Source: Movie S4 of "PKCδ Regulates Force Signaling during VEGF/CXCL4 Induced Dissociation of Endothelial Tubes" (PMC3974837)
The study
The authors let human endothelial cells form networks of cords on Matrigel, add factors that platelets release in wounds (the chemokine CXCL4 and the growth factor VEGF), and test what VEGF receptor signalling and the kinase PKCδ do in the cords' response.

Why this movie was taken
It is the treated half of a pair; Movie S3 shows cords in quiescent (0.5% serum) medium. Here HMEC-1 cells (human dermal microvascular endothelial line) had already formed cords on Matrigel, and CXCL4 (100 nM) and VEGF (2.5 nM) were added immediately before imaging. Single panel, live phase contrast, 20× objective, no fluorescent marker. 16 frames, 5 min apart, stated duration 1 h 20 min; no clock is printed. Scale bar 50 µm, lower right. Two black arrows with the text "cells respond to force at junctions" are the authors' annotations, overlaid at fixed positions; they are an interpretation, not a measurement. Junctions are where cords meet.

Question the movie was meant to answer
How, if at all, do the cords, the cells at their junctions and the surrounding Matrigel change in shape or position after CXCL4 and VEGF are added?

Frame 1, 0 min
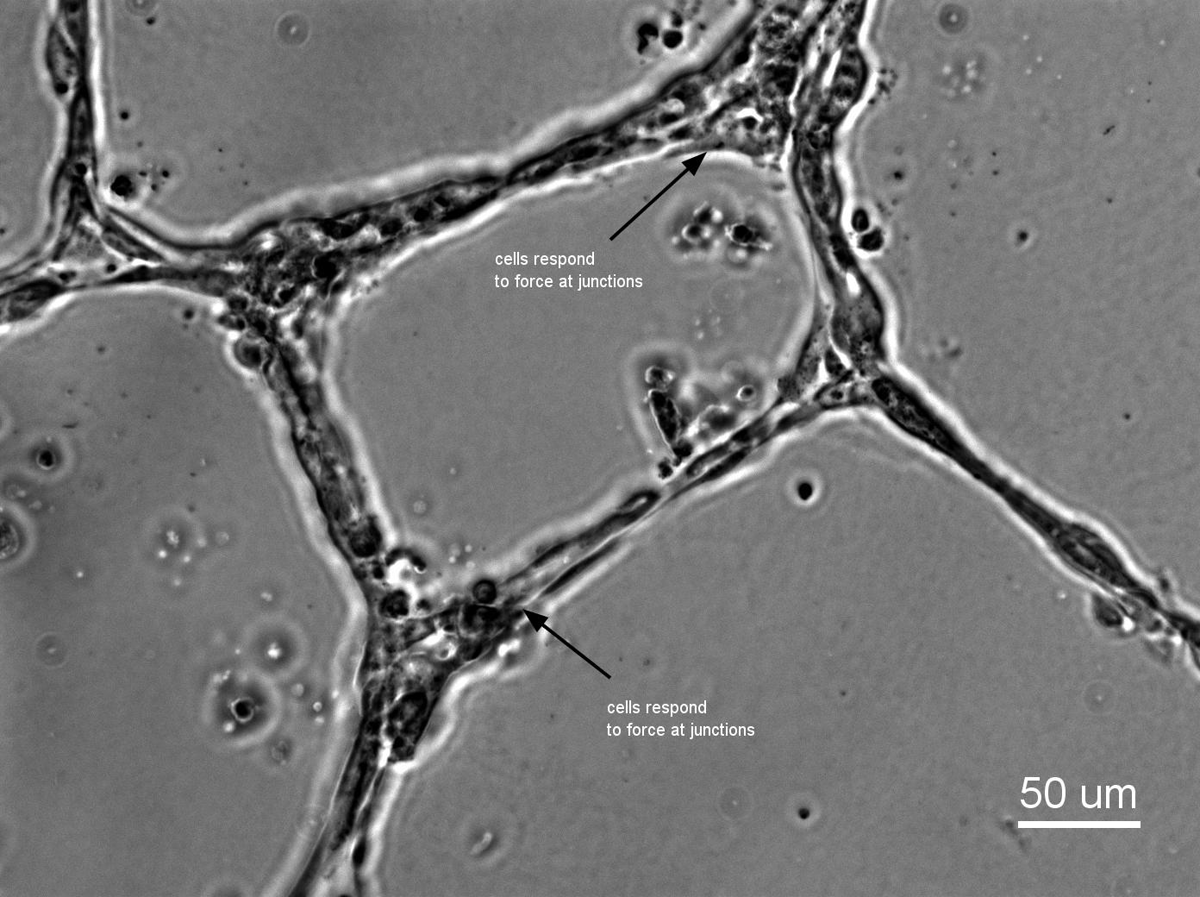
Human dermal microvascular endothelial cells have organised themselves here into a network of multicellular cords on Matrigel, a laminin-rich basement membrane gel. In such networks, cells generally grip the matrix through integrins and their neighbours through cadherins, while actomyosin pulls on both. A cord holds its shape when its pull is balanced by the other cords at its junctions and by the gel's resistance.

The network starts intact and probably under tension. Elongated cells lie along the cord axes, some strands only a cell or two thick, and fairly straight cords enclose a loop about 200 µm across. Several cells pack into broader junctions, where concave edges suggest pulling in several directions, though a still image cannot measure force. Rounded cells and fragments sit outside the cords, probably cells that never joined or have died; those lodged in the gel could reveal matrix movement.

CXCL4 and VEGF have just been added, so this is essentially the baseline. In other endothelial work, VEGF promotes motility and survival through VEGFR2, whereas CXCL4, acting partly through CXCR3, opposes angiogenesis. The experiment asks whether together they shift this balance, so that cords shorten, junctions move or split, or the gel deforms. Phase contrast shows shape and position, but not VEGF receptor or PKCδ activity.

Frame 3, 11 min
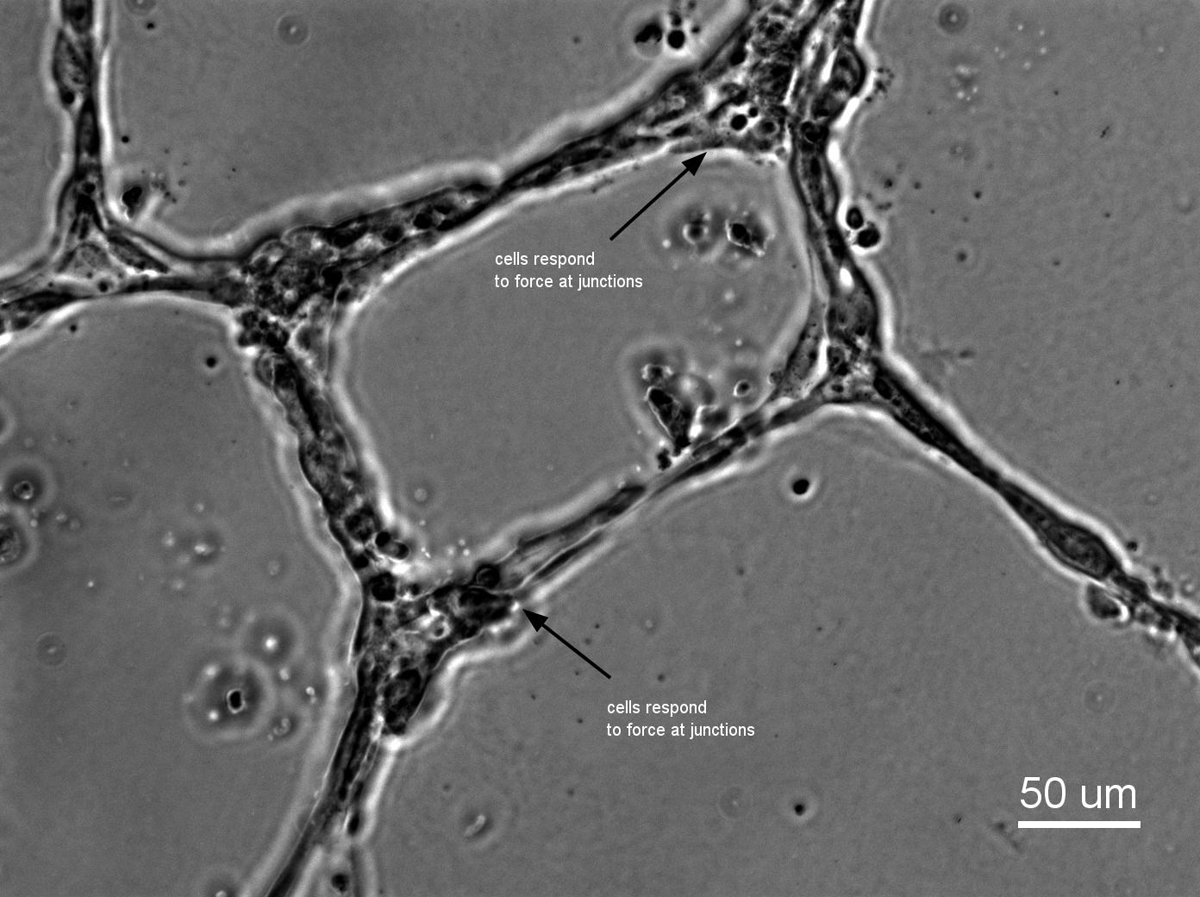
The network is already remodelling, with no main cord broken. Cells of the lower marked junction have moved about 8 µm toward the loop, while the cord below it swings outward. The Matrigel moves too: gel and debris just outside that junction shift up to about 8 µm the same way, debris in the angle of the outer left junction shifts about 7 µm toward the loop, and gel beyond the right junction moves inward by 2–3 µm. Movement converging from different sides argues against simple stage drift and suggests that cells are pulling the soft gel inward, although settling after the medium change could contribute.

Cells also rearrange within the cords. At the left junction, a protruding rounded cell draws into the cord's outline. Beside the lower junction, a bright, rounded cell becomes darker and less refractile by 5 min, consistent with changing shape or contact. Actomyosin tension and adhesion turnover probably drive these changes. This is fast enough for direct signalling without new gene expression, but the movement may have begun before CXCL4 and VEGF were added.

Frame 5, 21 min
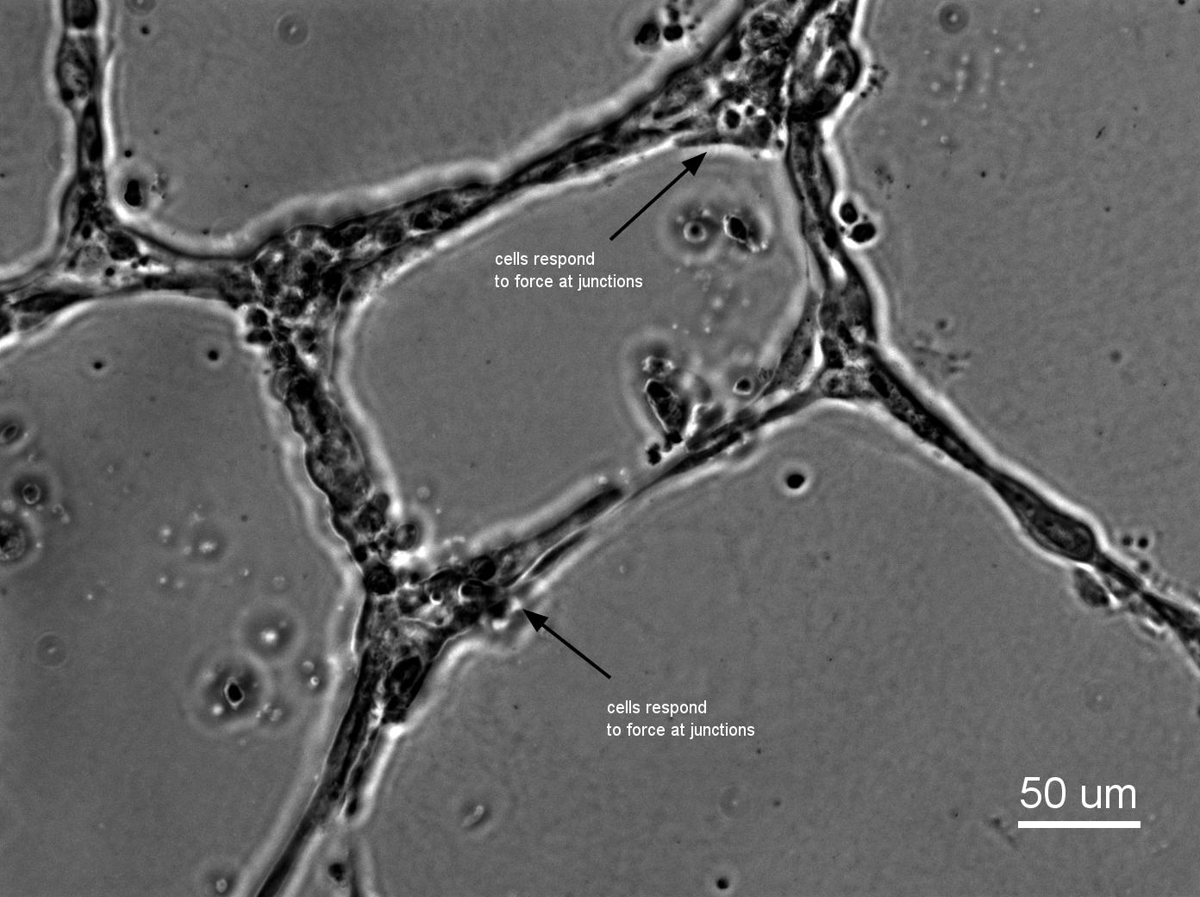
The cells are now travelling along the cords and drawing gel with them, and one thin link gives way. In the outer right cord, a swollen cell body moves about 9 µm; its junction moves too, so the gap between them closes by only about 5 µm, and gel beside the cord moves 4–5 µm the same way. Along the loop's lower side, the tapered end of an elongated cell retreats about 9 µm toward the lower marked junction, farther than nearby gel, so these cells are probably both sliding past their matrix and pulling on it. Below that junction, the lower cord's side strand draws up into a rounded tip, leaving a gap of about 10 µm by 21 min. In other cell–Matrigel networks, cells and local matrix move together, and long, narrow clusters break and retract (PMC6834294).

Junction cells rearrange too. Cells fill in the small outer left junction, and a cell that already bulged on the outer flank of the upper marked junction becomes rounder. A clear, bleb-like bulge about 10 µm wide pushes out from the left cord's base at 16 min and has changed shape by 21 min. Such bulging could reflect local contraction, loosened adhesion or cell stress. Nothing here ties these changes to CXCL4 and VEGF.

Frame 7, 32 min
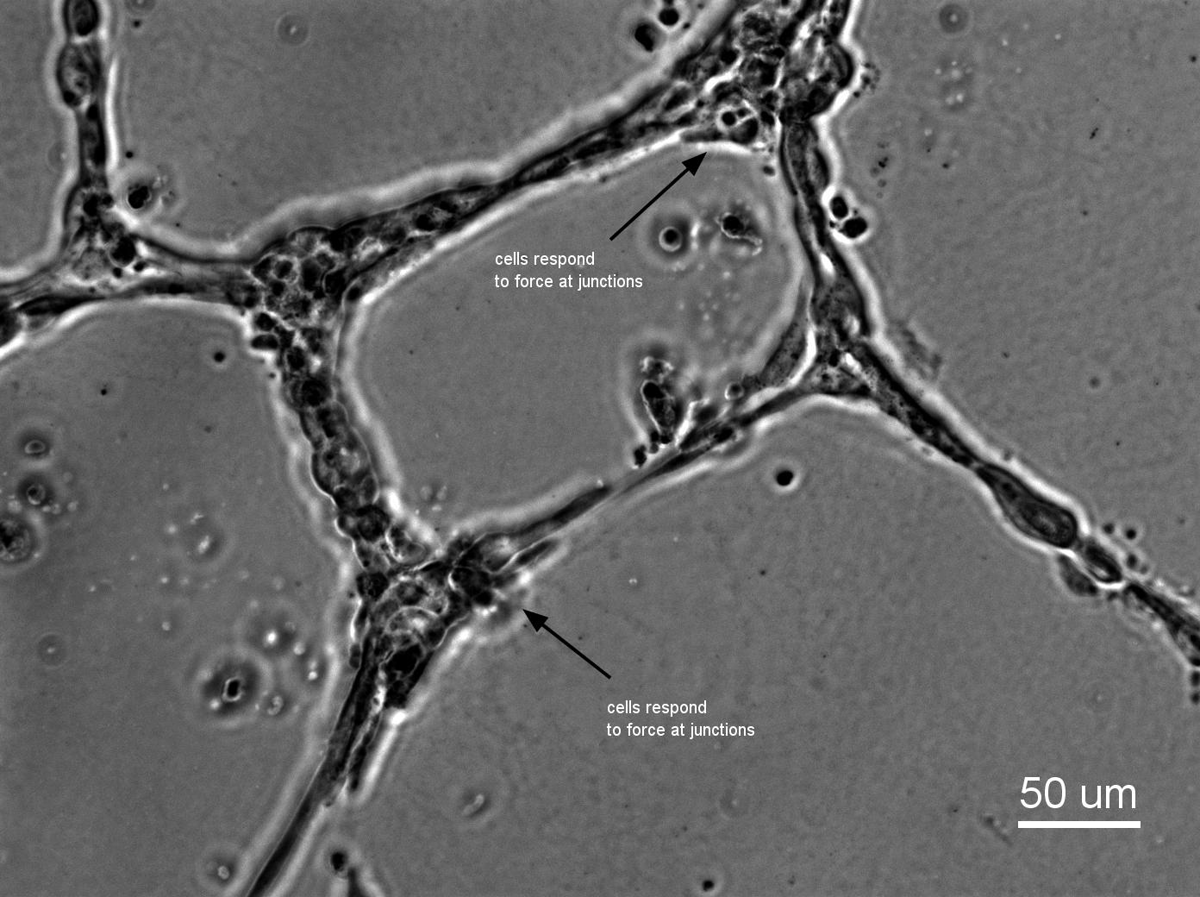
The junctions are becoming more compact, while the parted side strand retracts. At the lower marked junction, cells crowd together and a slender cell tip beside the loop's lower cord retreats about 10 µm toward them. Below it, the side strand's lower piece shortens into a separate stub, so about 25 µm of gel now lies between strand and stub, though a tether too fine to see could remain. Recoil of both ends fits a link that was under tension. The main cords hold. The cell that had bulged from the left cord's base flattens back against it, which makes early death less likely there and fits changing contraction and adhesion. The large cell on the upper marked junction's outer flank stays rounded. The left cord is more scalloped, as its cells round up against one another.

In the outer right cord, the swollen cell moves another 8 µm while the gel beside it moves about 5 µm, so the cord is still shortening within gel that is itself being drawn inward. Gel below the lower junction also moves another 5 µm toward it. Convergence from several sides points to pulling by the cells, but nothing here isolates the effect of CXCL4 and VEGF.

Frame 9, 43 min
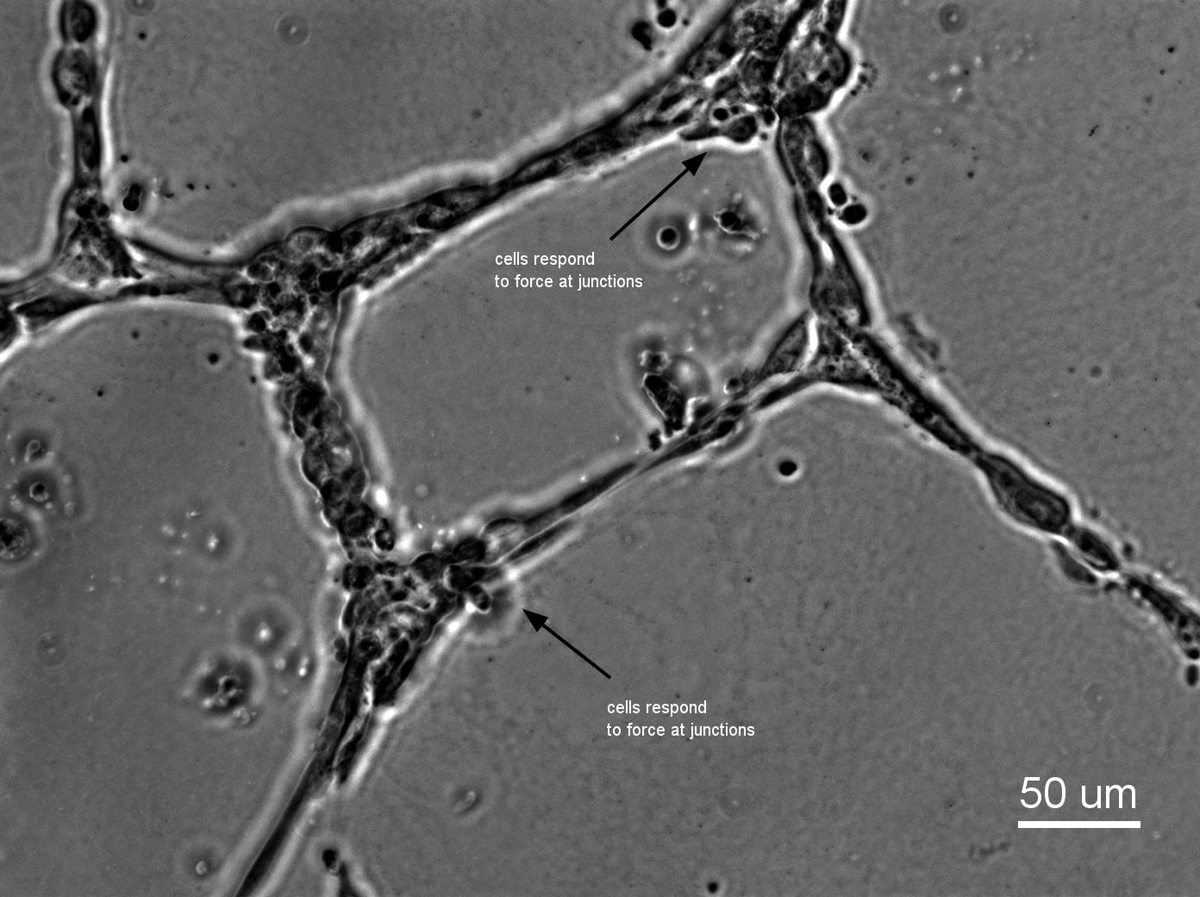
The cells are now redistributing tension across the network, with some cords stretching as others move inward. The left cord and the lower marked junction shift about 5 µm outward, away from the loop, and nearby gel goes with them. Debris against the loop's lower cord instead moves about 5 µm together with the right junction. The two ends of this lower cord therefore move apart by about 5 µm, so it is probably being pulled from both ends. It looks straighter, and the slender cell whose tip had retreated re-extends along it by 37 min. Unequal pulling by actomyosin, through cell contacts and the gel, could explain this, possibly including cords outside the field. Faint dotted lines now run out through the gel from the lower junction, probably matrix drawn into alignment by that pull; a focus change could sharpen the gel's grain but would not readily orient it. The outer right cord's swollen cell still gains about 4 µm on its junction, so contraction is regional, not uniform.

Junction cells keep reshaping. At the left cord's base a spread cell retracts into a compact body and the link narrows; a small lobe emerges from the lower junction by 43 min. The large cell on the upper marked junction's outer flank grows rounder still, so its rounding is lasting.

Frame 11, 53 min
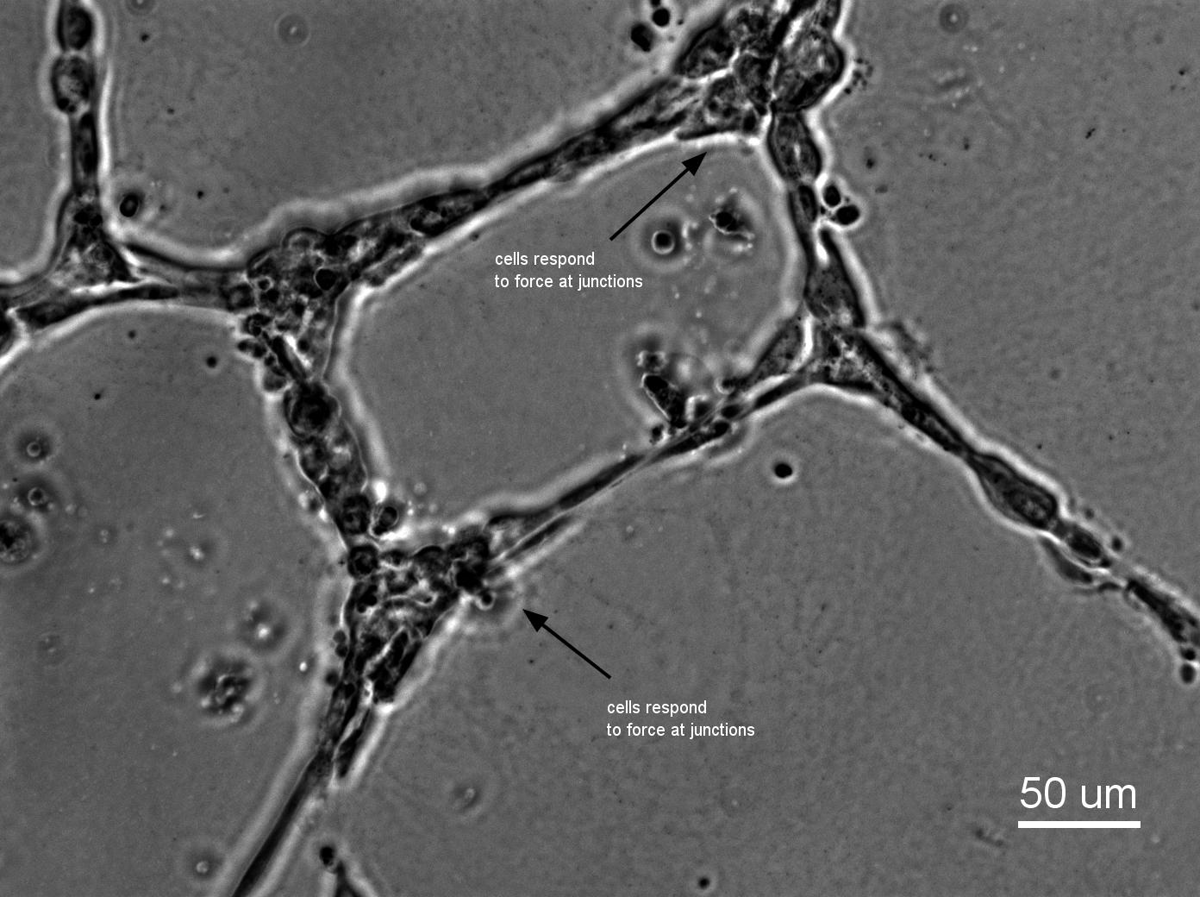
The cells are redistributing within the cords, so junctions smooth while strands thin and one lets go. In the right cord, two parallel strands enclosed a slit; between 43 and 53 min the outer strand thins and parts from the cell above, leaving a free, rounded tip. The inner strand still carries the cord. Contraction at a narrow cell–cell contact would explain this, as would local loss of adhesion.

At the upper marked junction, the rounded cells on the loop-facing side are drawn inward, leaving a smooth concave edge by 53 min. This suggests they have spread or been pulled into the junction. The large cell on the outer flank stays round.

The left cord is becoming more segmented. Below its upper junction, a slender strand now leads to a large rounded cell, small rounded bodies sit along the outer flank, and another cell rounds out at the base. Its cells may be contracting while their contacts and adhesions loosen, though the cord remains continuous.

The gel's inward movement has slowed to a shared shift of about 1–3 µm, so some drift is possible. The outer right cord's swollen cell still gains about 4 µm on its junction, supporting local shortening. Dependence on CXCL4 and VEGF remains untested here.

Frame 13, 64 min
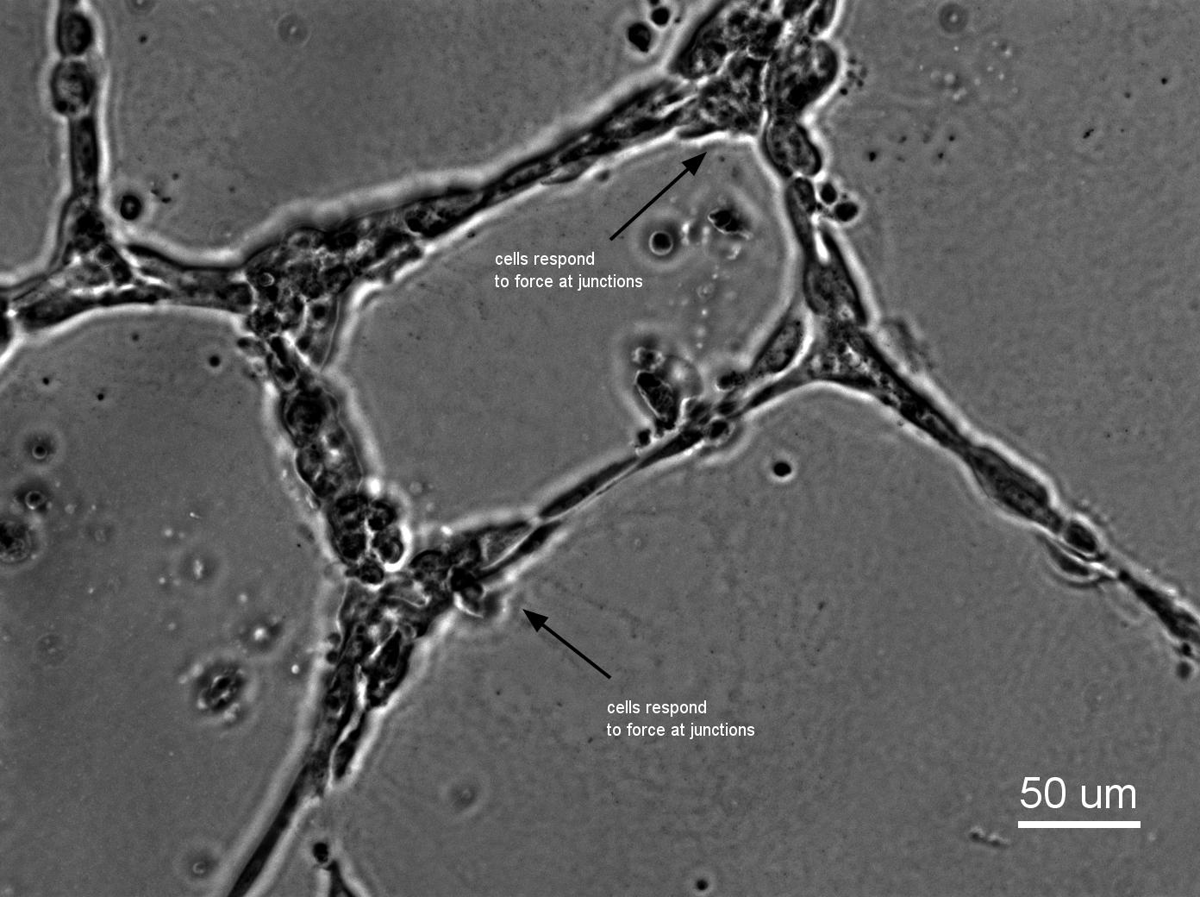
The cells at the left cord's base are now pulling together and partly separating from the lower marked junction. By 59 min they crowd into a cluster, and by 64 min it bulges into the loop with a deep cleft beside the junction, leaving a narrow link. Cell–cell contacts there are probably yielding as contraction pulls in opposing directions; detachment before rounding would look similar.

Elsewhere the cords thin between cell bodies. In the loop's lower cord, two elongated cells now meet at a fine waist, and the right cord narrows below a cell that rounds up near the upper junction. The outer strand that had parted there stays apart. The lower junction's small lobe grows into a broader, partly rounded protrusion, too persistent for a brief bleb; whether it is spreading or lifting off the gel is unclear.

In the outer right cord, the swollen cell gains about 3 µm on its junction. Drift would carry both together, so this is real shortening, slower than before. The gel now moves only 1–2 µm. Which of these changes depend on CXCL4 and VEGF cannot be told from this field alone.

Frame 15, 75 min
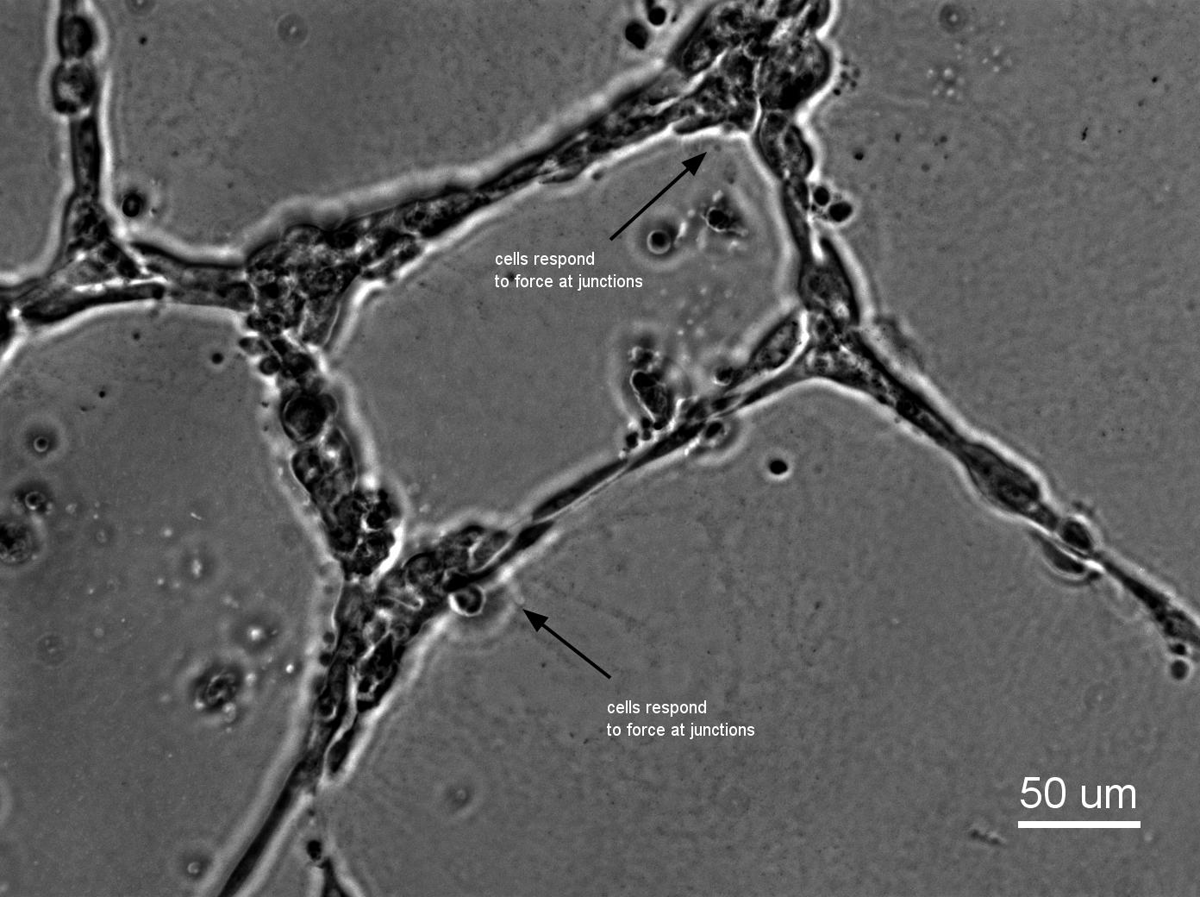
The junction cells are contracting again, rounding up without breaking the main loop. At the lower marked junction, the broad protrusion draws in by 69 min and is a compact, refractile sphere about 15 µm across by 75 min, so the cell is rounding rather than spreading onto the gel. On the loop-facing side, the junction's smooth, tapered edge bunches into rounded bumps. Cortical actomyosin is probably overcoming adhesion to the gel and neighbours, although stress or early death could also round the protruding body.

The left cord's base cluster still bulges beside its cleft, but its narrow link to the junction holds and looks smoother, so separation has not progressed. Farther up, a large cell rounds more distinctly and is pinched off from the cells below, continuing the cord's segmentation.

The outer right cord's swollen cell moves only 2–3 µm, about as far as the nearby gel, and gains nothing on its junction, so its shortening has paused. Changing pace from place to place points to local changes in pull or resistance; the factors' contribution remains unresolved.

